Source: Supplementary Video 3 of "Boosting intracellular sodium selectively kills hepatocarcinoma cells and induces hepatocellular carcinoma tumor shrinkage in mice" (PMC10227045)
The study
The authors use monensin, a compound that carries Na+ across cell membranes, to ask how liver cancer cells and healthy hepatocytes handle a sodium load. They compare culture media with and without Na+.

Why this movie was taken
It is one of a set of live recordings with or without 10 µM monensin, in medium with or without Na+. This one is the control without monensin, in Na+-free DMEM (Na+ replaced by choline). The cells are C1C7 (Hepa1c1c7) mouse hepatoma cells. Widefield brightfield is overlaid with two dyes: green, ION NaTRIUM Green-AM, reports intracellular Na+; violet, TO-PRO-3, enters cells with leaky membranes and marks nuclei of dead cells. Single panel, 20x objective. The methods state an image every 30 min over 20 h at 37 °C, but this file has only 7 frames and no printed clock, so its exact time span is unsure. Scale bar 50 µm (printed sideways, lower right).

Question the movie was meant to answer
Without monensin and without external Na+, what happens over time to the cells' shape, sodium signal and death-dye signal?

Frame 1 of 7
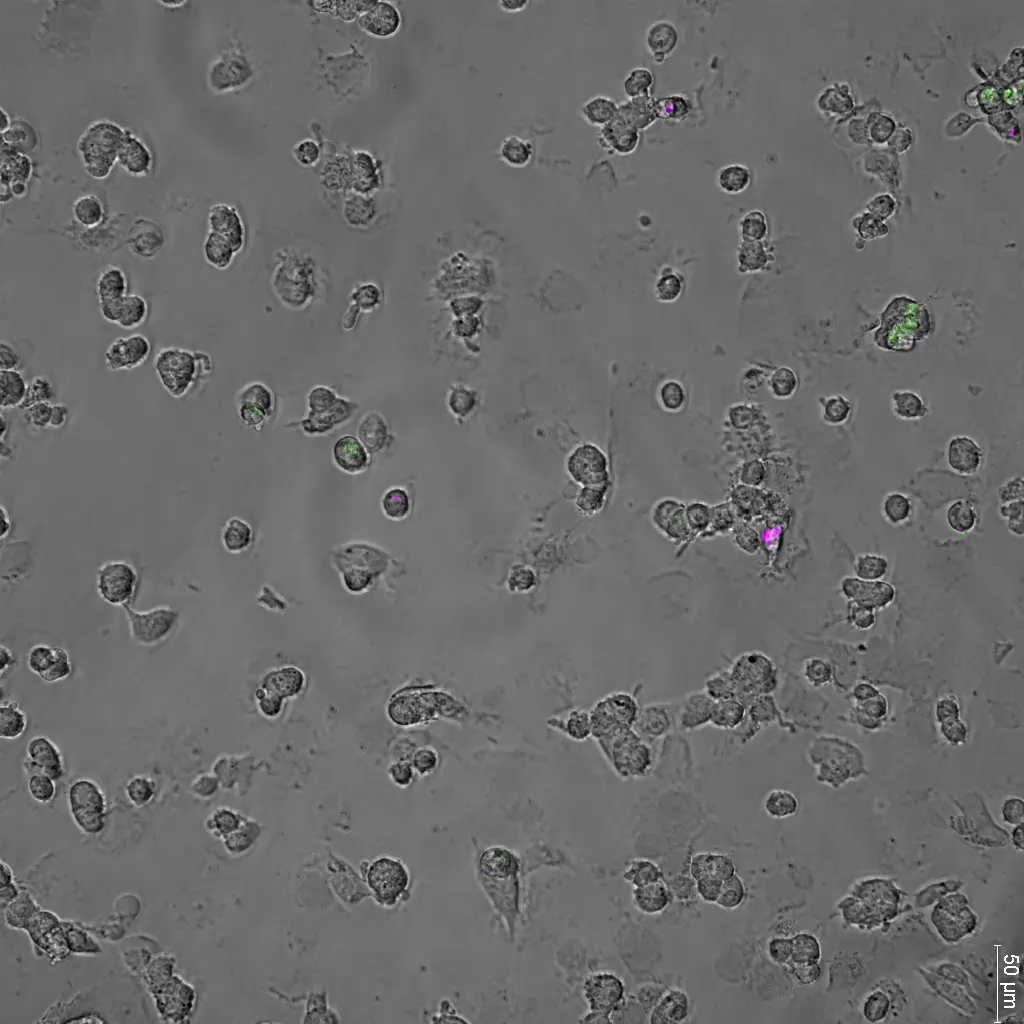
Hepa1c1c7 hepatoma cells, like other animal cells, normally keep cytosolic Na+ low: the Na+/K+-ATPase pumps it out, and the resulting inward gradient drives Na+/H+ exchange, Ca2+ extrusion and nutrient uptake. Here choline replaces external Na+, so that gradient is abolished or reversed, and without monensin no added carrier moves Na+ across the membrane. The control asks whether cells tolerate Na+ withdrawal alone; any rise in NaTRIUM Green would have to come from residual or internal Na+, or from changes in the dye itself.

The population is already mostly rounded, as single cells and small clumps with granular cytoplasm and rough or knobbly margins. A few cells remain spread, including a tapered one with a long process, and thin, ragged sheets and fibres lie beside some rounded cells, suggesting they have retracted. Weak attachment after plating or stress from the choline medium could each explain this; one frame cannot separate them.

NaTRIUM Green is detectable in only a few cells, most clearly one compact clump and a group at the field's edge, so most cells probably hold little Na+, though uneven dye loading could contribute. TO-PRO-3 marks about four cells, so most membranes still exclude it despite the rounding.

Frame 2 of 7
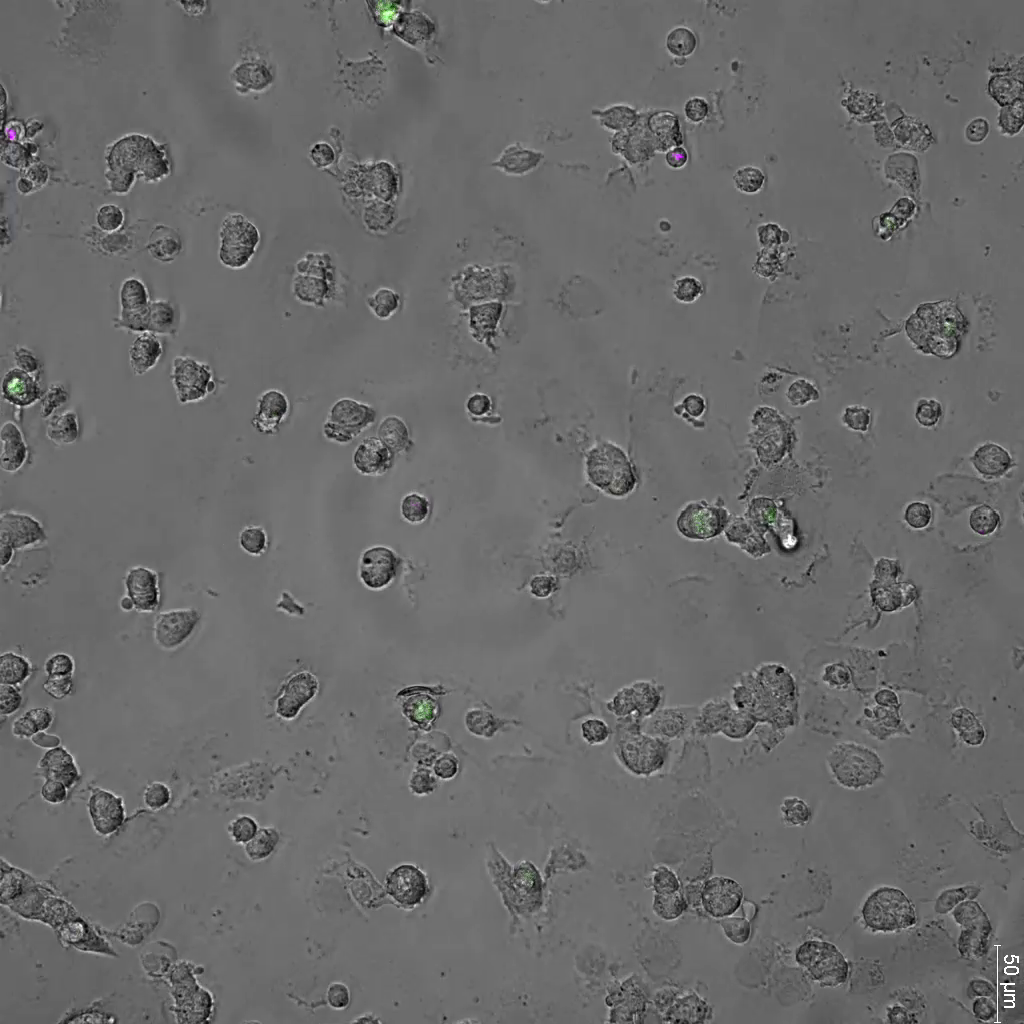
The hepatoma cells are still rearranging their shape and contacts, which probably takes a working cytoskeleton, so rounding in Na+-free medium has not meant widespread death. Several lobed doublets and clumps have drawn into smoother, more compact bodies, probably through actomyosin tension and cadherin contacts, although overlap or a change in cell volume could look similar. A partly spread cell has rounded up, leaving thin strands beside it, while a formerly round single cell appears to have flattened into a spindle, so adhesion is not changing in one direction only.

NaTRIUM Green changes cell by cell rather than rising everywhere: the bright clump and one round cell have dimmed at least ninefold, while a few others now show patchy signal, one of them probably brought into view by drift. With external Na+ replaced, dye leakage, focus or shifts in a cell's own internal Na+ are likelier than influx. The cell most strongly marked by TO-PRO-3, in the cluster right of the centre, has lost its signal and a refractile body lies in its place, probably a corpse losing DNA or dye, so absence of label does not prove an intact membrane. TO-PRO-3 still marks about three cells; one at the field edge came in by drift and one has apparently shifted along its clump, so membrane failure is not visibly spreading.

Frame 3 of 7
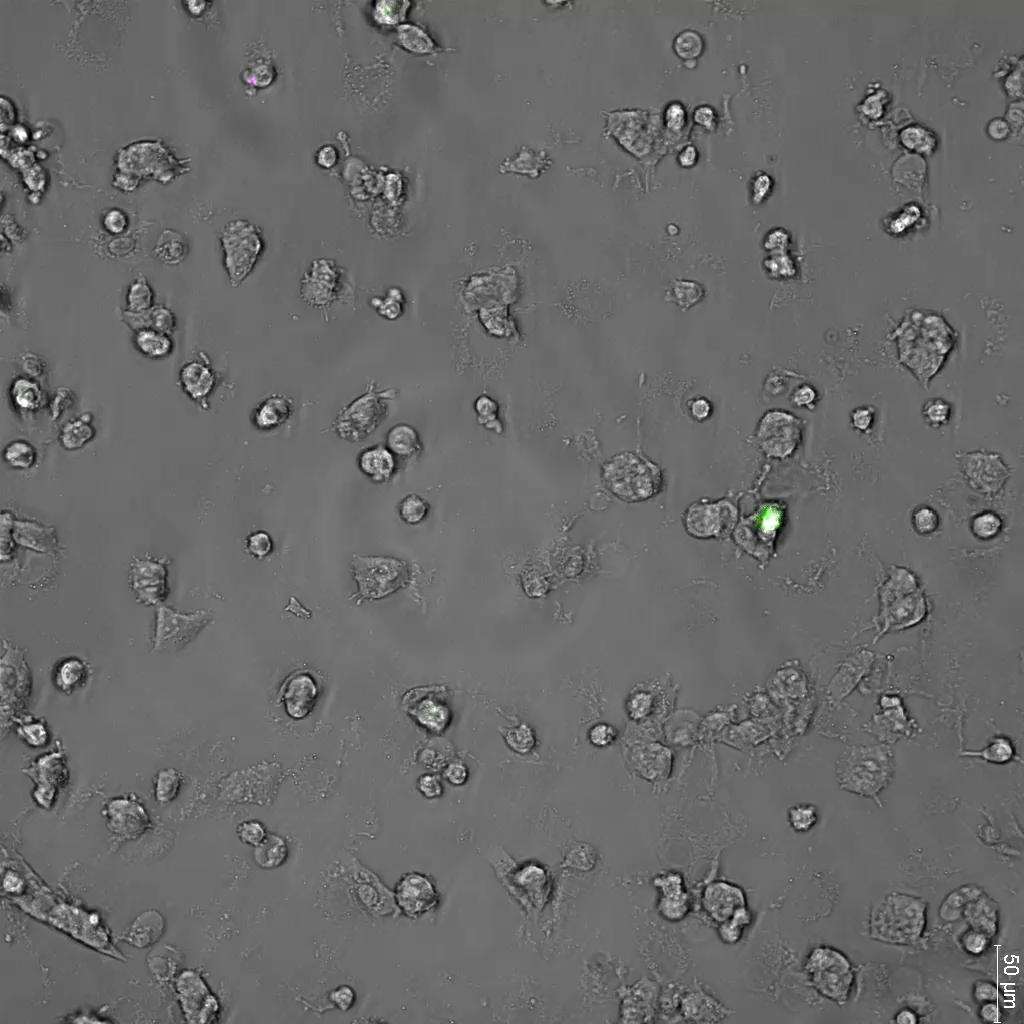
Many hepatoma cells are now gripping the substrate and spreading, which favours incomplete attachment over progressive Na+-withdrawal stress as the cause of the early rounding. A smooth round cell near the centre has become flat and angular, an oval cell has tapered, and several clumps now extend short spikes and broader margins. Actin-driven protrusion anchored by integrins probably does this, so these cells apparently still have energy and a working cytoskeleton without external Na+. A focus shift sharpens thin edges, but the outlines themselves have changed. Many small single cells stay round.

NaTRIUM Green has faded in most previously labelled cells, but the different focal plane, which turns round cells from dark to bright, could hide their signal, so this is no evidence of Na+ loss. One compact cell in the cluster right of the centre has nonetheless brightened about sevenfold. It lies against the refractile remnant of the cell that TO-PRO-3 first marked most strongly, so stress in a dying cluster, shrinkage concentrating its dye, or overlap could each explain the flare. TO-PRO-3 newly marks one small knobbly cell, while earlier labelled cells have lost visible signal, so its count may underestimate death.

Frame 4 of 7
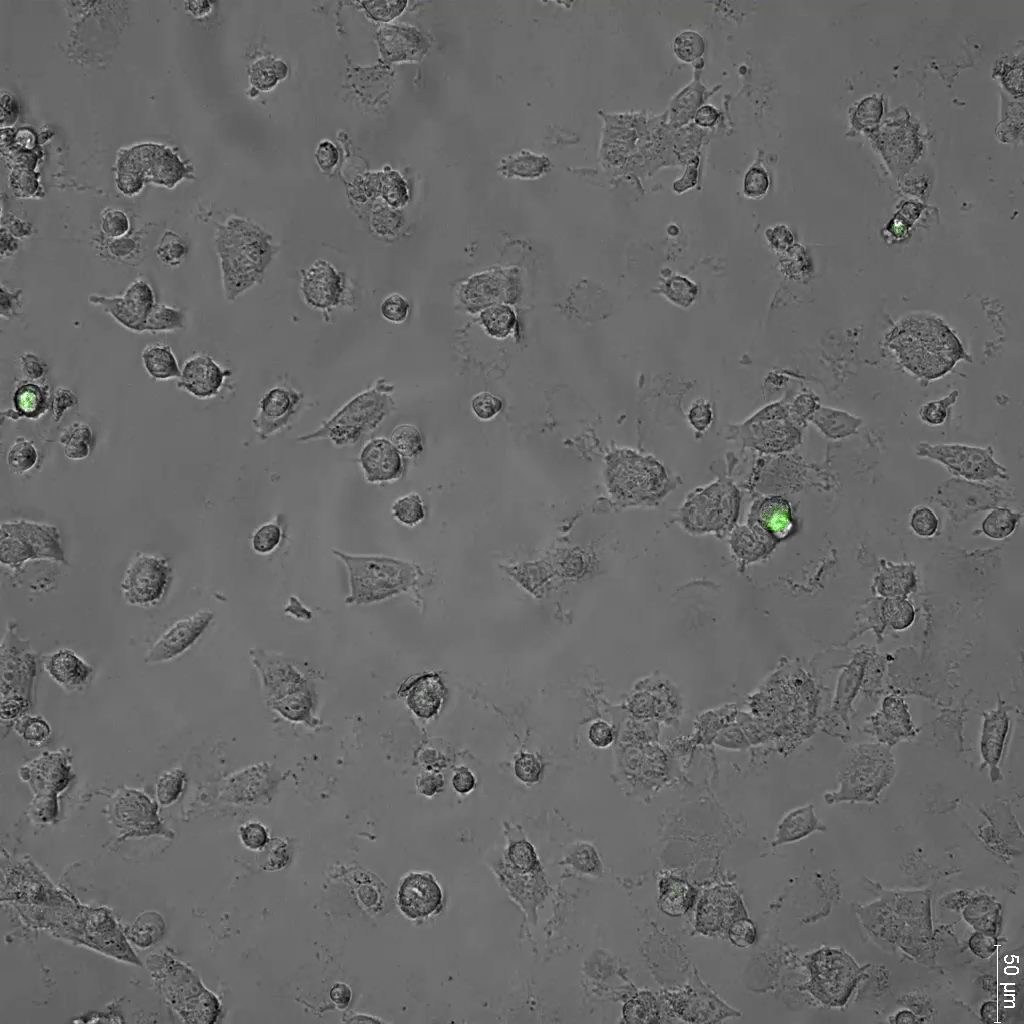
The hepatoma cells are now spreading across most of the field, so Na+ withdrawal alone is not blocking adhesion or shape change. Even small cells that had stayed round are joining in: one below the central clumps has become a tapered spindle, an oval cell has flattened into an angular one, and several round cells beside a spread cell have flattened against it into a continuous patch. Actin protrusion and new integrin adhesions probably drive this, with cell–cell adhesion holding the patches together. The focus is back near its first plane, which darkens round cells again but cannot explain the new outlines. Some cells remain round.

NaTRIUM Green stays confined to a few cells. The bright clustered cell keeps about the same total signal over a similar area, so it shows neither clear dilution nor further Na+ gain. A round cell at the field's edge and a small paired cell, both labelled two frames ago, shine again now that focus has returned, so their dimming in between was probably optical and their recovery is not a new Na+ load. No TO-PRO-3 is visible; the previously marked cell persists without signal, so this is not proof of recovery.

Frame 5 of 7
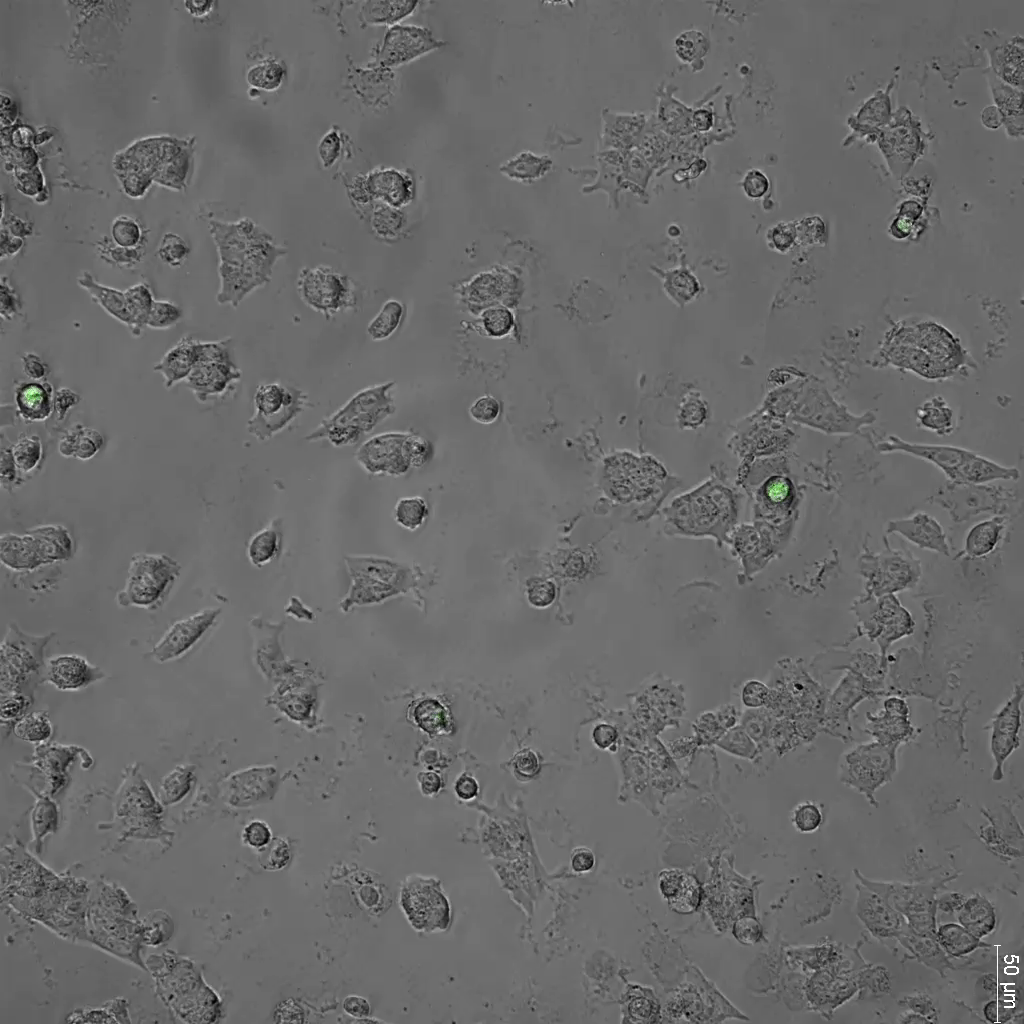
The hepatoma cells are still spreading without external Na+, but attachment turns over in both directions, so energy and cytoskeletal control apparently persist. Around the central cluster, a small round cell has become an angular spread one, a neighbour has tapered, and a round cell lying on a spread one has flattened into a broader shared patch. Pairs elsewhere have drawn together, probably through cadherin contacts and actomyosin tension. Meanwhile, a tapered cell below the large patch and an angular one near the centre have rounded up. Mitotic rounding, detachment or early stress could each explain this; no division is visible yet.

NaTRIUM Green remains restricted to a few cells. The brightest cell stays compact, apparently on or inside a flat neighbour, and has lost about half its signal, through Na+ loss, dye export, bleaching or a small change in focus. The round cell at the field's edge holds its signal, so the fall is not shared by all cells. One round cell has regained part of the signal it showed earlier while another has lost a faint trace, arguing against a population-wide Na+ rise. TO-PRO-3 remains undetectable, so no new membrane failure is evident.

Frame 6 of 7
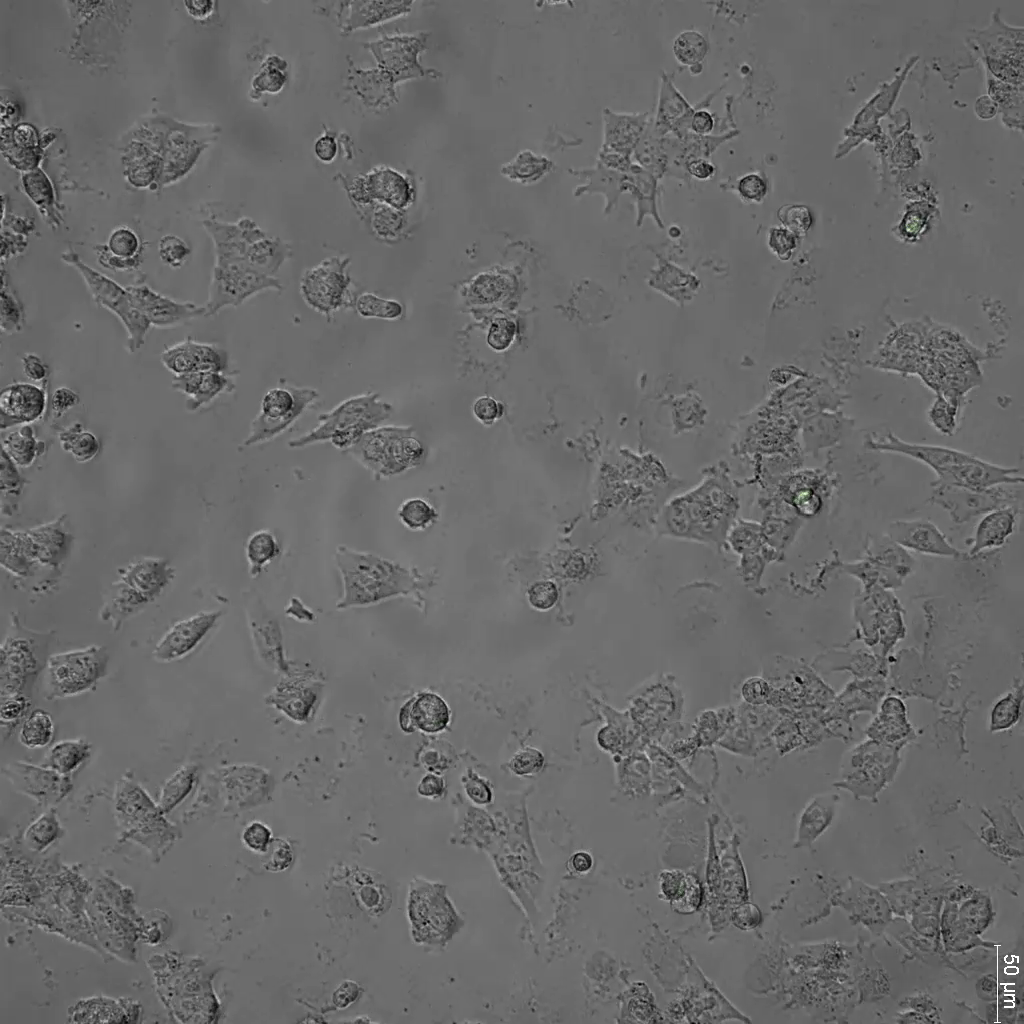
The hepatoma cells are flattening further and joining neighbours, so late in this control they can still extend and adhere without external Na+. A dome-shaped clump has spread into adjoining cells with a visible boundary, and a compact chain beside it has stretched into long cells touching an angular neighbour, probably through actin protrusion and new integrin adhesions. The cell that had rounded below the large patch is a spindle again with no sister visible, so its rounding was reversible and division or death is now less likely. Another short spindle has rounded, so turnover continues.

NaTRIUM Green has dropped by about four-fifths across the field. The brightest cell has dimmed about fivefold, leaving a small remnant beside a refractile body, and the round cell at the field's edge has lost all visible signal while looking larger and paler, which could mean swelling with dye leakage or overlap with a neighbour. One small paired cell keeps nearly the same signal, so uniform bleaching does not explain everything. The Na+-containing control also loses nearly half its signal at this step, so the drop need not mean Na+ leaving the cells. TO-PRO-3 is still undetectable, but its earlier fading means this cannot exclude death.

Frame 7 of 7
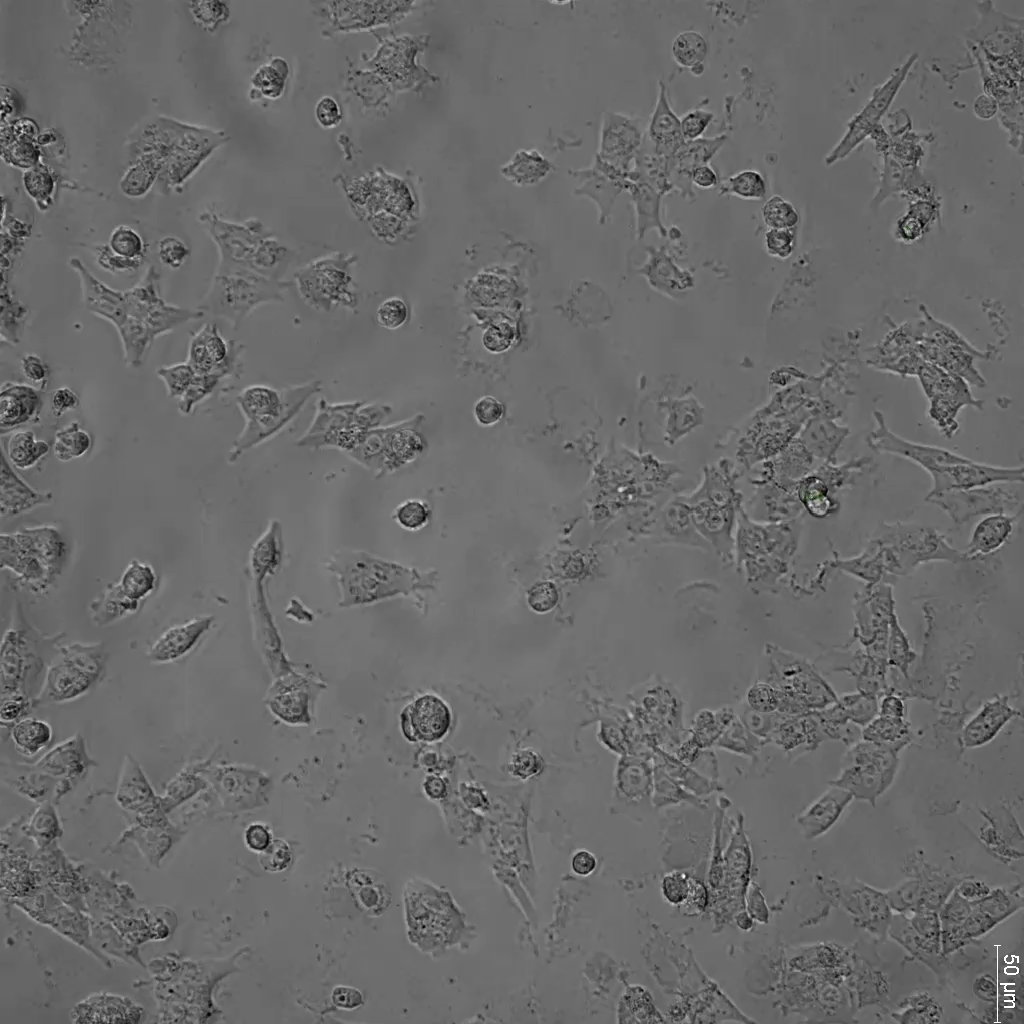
The hepatoma cells end the recording still spreading and making contacts, so without monensin this population keeps its adhesion and cytoskeletal function in Na+-free medium. The cell that had just rounded is a spindle again, and an elongated neighbour has stretched up to meet it, forming a chain. Close by, a compact clump has flattened into angular cells, two joined spindles have broadened with a new protrusion, and a round cell on a spread one has lost its sharp dome. Actin protrusion with integrin and cadherin adhesion probably drives this; it suggests ATP is still available. Turnover persists: an oval cell has become round, and part of a flattened pair has rounded up. Some cells have stayed round throughout.

NaTRIUM Green is now just traces in two compact cells, with no population-wide Na+ rise, although dye loss or bleaching could hide small changes. No TO-PRO-3 is visible, so widespread membrane failure is unlikely, but its earlier fading leaves individual deaths uncounted.

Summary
Animal cells normally use Na+/K+-ATPase to keep cytosolic Na+ low, and the inward gradient drives pH, Ca2+ and nutrient transport. Choline replaced external Na+ here, so that gradient should collapse or reverse, with no monensin to carry Na+ across the membrane. The hepatoma cells nevertheless went from mostly rounded to largely spread.

If seven frames cover the stated 20 h, each interval is about 3.3 h; if they are consecutive 30 min images, the movie lasts only 3 h. In frame 1, most cells were round singles or clumps. By frames 3–4, many had flattened, tapered or joined patches. By frames 6–7, flat patches, spindles and chains were widespread, although some cells stayed round and a few rounded up again. The textured cell area grew from roughly 28% to 36% of the field. Actin protrusion and integrin adhesion probably drove the spreading.

NaTRIUM Green stayed confined to a few cells, flared in one at frames 3–4, then nearly vanished by frames 6–7. TO-PRO-3 marked about four cells at first, three in frame 2, one in frame 3 and none afterwards.

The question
Without monensin or external Na+, the cells spread and gained contacts, shown most clearly by comparing frames 1, 4 and 7. NaTRIUM Green showed no population-wide rise, and only traces in two cells remained in frame 7. TO-PRO-3 did not accumulate (frames 4–7).

The movie answers clearly for shape and partly for the dyes. The Na+-containing control also spread from many rounded cells, so weak early attachment is likelier than Na+ withdrawal as the cause of rounding. That control began with about 44 NaTRIUM-positive regions against five here, which fits lower Na+ without external Na+, if loading and display were alike. Its signal also fell by about 86%, and its TO-PRO-3 faded too, so neither fade is specific to Na+ withdrawal. With monensin and Na+, dozens of TO-PRO-3 spots persisted to the last frame, so lasting, widespread death would probably have shown here. Focus differs in frame 3 and could hide dye, and cells that lost TO-PRO-3 make single deaths hard to count.

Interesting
First, cells spread despite Na+ replacement. Loss of the Na+/H+ exchanger NHE1 slows migration of breast cancer cells (PMC4359231), so these cells may use residual Na+ or Na+-independent pH control. Spreading is certain; the mechanism is a guess. Measure residual Na+ and cytosolic pH, and inhibit NHE1 or V-ATPase during spreading.

Second, TO-PRO-3 disappears from cells that remain. A small round cell left of the centre carried it in frames 1–2 and persisted unlabelled through frame 7, and the most strongly marked cell became a refractile, unlabelled body by frame 2. This could mean a corpse losing DNA or dye, bleaching, or, for the small cell, transient leakage and repair. I am fairly sure of the small cell's identity but not of the cause. Add fresh TO-PRO-3 and a viability dye at the end, with fixed dead cells as a bleaching control.

Third, round cells sit on or inside flat neighbours, including the long-lasting NaTRIUM-bright cell (frames 4–7), which flared beside that refractile remnant. This could be overlap, uptake of dying cells or entosis. The contact is clear, but internalisation is unproven. Confocal stacks with membrane and lysosome markers, plus ROCK inhibition, would separate these possibilities.

